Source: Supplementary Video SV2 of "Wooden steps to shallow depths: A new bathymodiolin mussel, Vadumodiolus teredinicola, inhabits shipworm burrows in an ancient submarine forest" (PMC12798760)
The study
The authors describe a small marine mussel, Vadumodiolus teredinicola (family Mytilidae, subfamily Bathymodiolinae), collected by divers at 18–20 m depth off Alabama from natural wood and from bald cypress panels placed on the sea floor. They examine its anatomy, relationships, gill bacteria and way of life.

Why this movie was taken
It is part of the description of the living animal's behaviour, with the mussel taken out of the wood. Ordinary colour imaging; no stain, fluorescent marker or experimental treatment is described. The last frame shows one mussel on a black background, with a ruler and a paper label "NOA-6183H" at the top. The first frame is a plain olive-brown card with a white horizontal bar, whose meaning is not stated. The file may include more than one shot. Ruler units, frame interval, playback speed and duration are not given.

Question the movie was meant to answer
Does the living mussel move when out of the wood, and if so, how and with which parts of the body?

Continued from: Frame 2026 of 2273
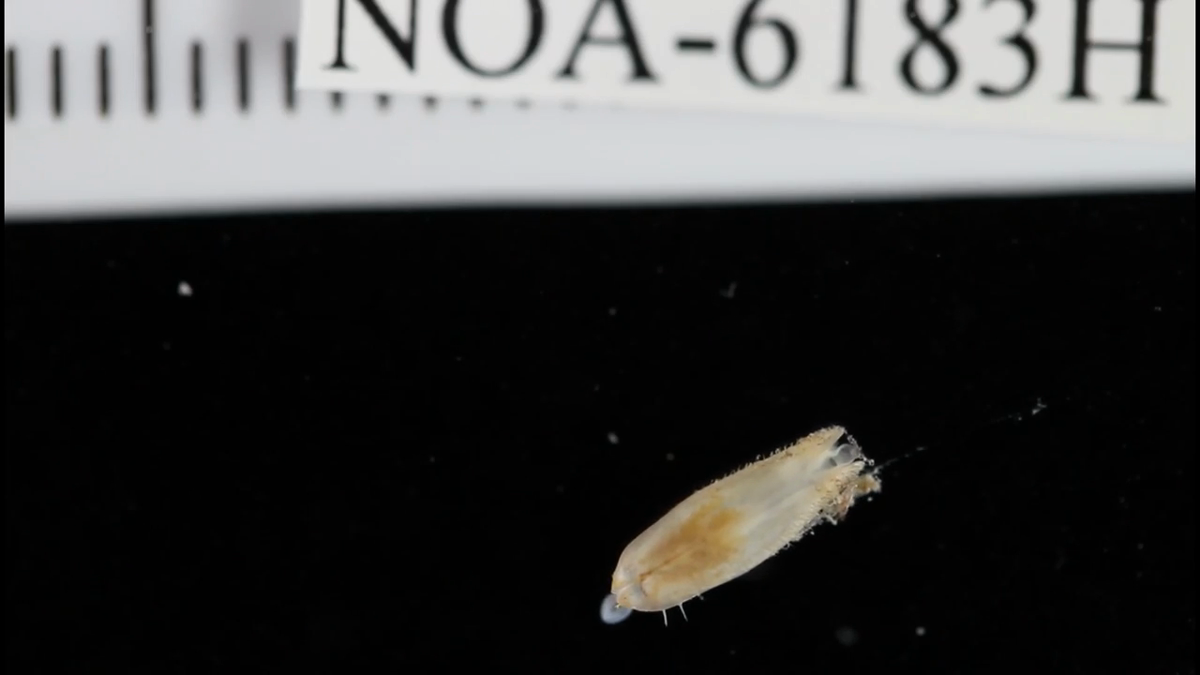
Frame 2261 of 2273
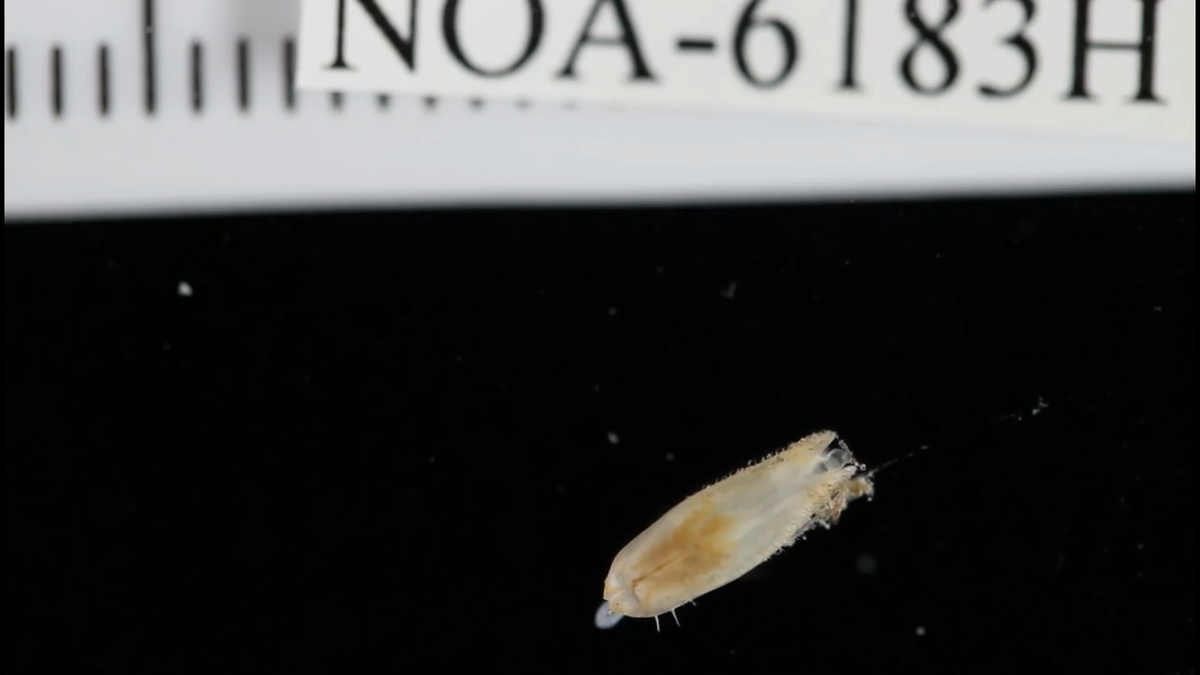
The mussel makes only a small forward move here, much weaker than its last strides. The foot tip edges slightly ahead while the shell stays put. The shell then glides slowly forward by about 3% of its length, mostly late in the interval, closing on the tip so that less foot shows. This order again fits a brief reach followed by a gentle pull of the pedal retractors against a tip that is at least partly held. There is no backward slip, and the reach expected from the re-emerging stub stays short. The animal may be pausing, tiring or resetting its hold.

The gape stays open, and the debris in line with the trailing strand holds its place as the shell moves away. The strand may still be stuck to the surface, but no continuous link to the debris can be seen, and the animal is not stopped.

Over the movie, the mussel moves anterior end first by repeated extension, anchorage and pulling with its foot, without visible valve clapping.

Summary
The mussel crawls by reaching with its foot, holding with the tip, and hauling the shell up to it, probably with pedal retractors. Foot extension probably combines blood filling, as shown in a freshwater mussel (PMC6361212), with squeezing by transverse and circular muscles; the exposed foot thins clearly only in long reaches. Frames 6–286 are titles. At 301–316 the mussel lies on its side with its foot already out. The foot lengthens by 406, and the shell rolls nearly back-up by about 430. A first pull gains about 11–14% of shell length, including the end of the roll, and 60–70% of it is lost as the foot lengthens again. A second pull gains about 9%, and by 1261 nearly all of it is lost, so these two pulls leave only about 3–6%. A short pull around 1361–1371 gains 7–8% and keeps it. Two large strides follow, about a third of a shell length in 1456–1741 and just over a quarter in 1741–2026, with almost no slip. By 2261 progress is slight, about 3%. From 316 to 2261 the anterior end advances by somewhat less than one shell length, including the shift during the roll.

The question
The movie answers clearly that this mussel moves when out of the wood, and that the foot is the organ doing it. Evidence for the order of reach, hold and pull comes from 426–711, 711–971, 1361–1371 and 1456–1741, where the shell moves to a fixed tip while the exposed foot shortens. Frames 1446, 1741, 2026 and 2261 show the net advance past stationary specks. The valves stay parted with no visible clapping, so they probably do not drive the strides. The movie answers only partly how the tip grips and which muscles act, since neither is visible. Speed is unknown, and one animal on a smooth surface does not show how it moves in wood.

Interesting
1. Backward slip falls from 60–70% and then nearly 100% of the gain in the first two cycles to a few per cent or less afterwards. A foot pushing on a held tip, shell friction, or recoil of a stretched attachment behind the shell could explain it. The posterior clump is drawn out by the early pulls and settles back as the shell slips, which supports recoil; yet the clump stays drawn out without slip at 1371–1446 and after the last large stride, so recoil is not sufficient. The decline is clear, the cause is not. Test: film more animals, cleaned of posterior strands or not, on smooth, rough and wooden surfaces.

2. Faint specks trail behind the clump from the first pull, and a fine strand is plain by 1446. It lets go during the largest stride without any jump in the shell's pace, leaving debris near where the clump was at 1446. A strand trails again by 2026. It could be mucus, byssus or fouling. Test: collect it for microscopy, byssal-protein staining and mucin staining.

3. The mussel rolls nearly back-up before its first clear stride. Righting may align the retractors for a straight pull. The roll is clear, but its purpose is a guess from one event. Test: place animals on either side or on their backs and compare strides before and after righting.

4. In the two large strides the foot reaches about 10 degrees or more toward one flank and the shell's heading turns the same way, by about 7 degrees in total. Foot placement may therefore steer the animal. Test: compare foot angle and turning over many strides and animals.

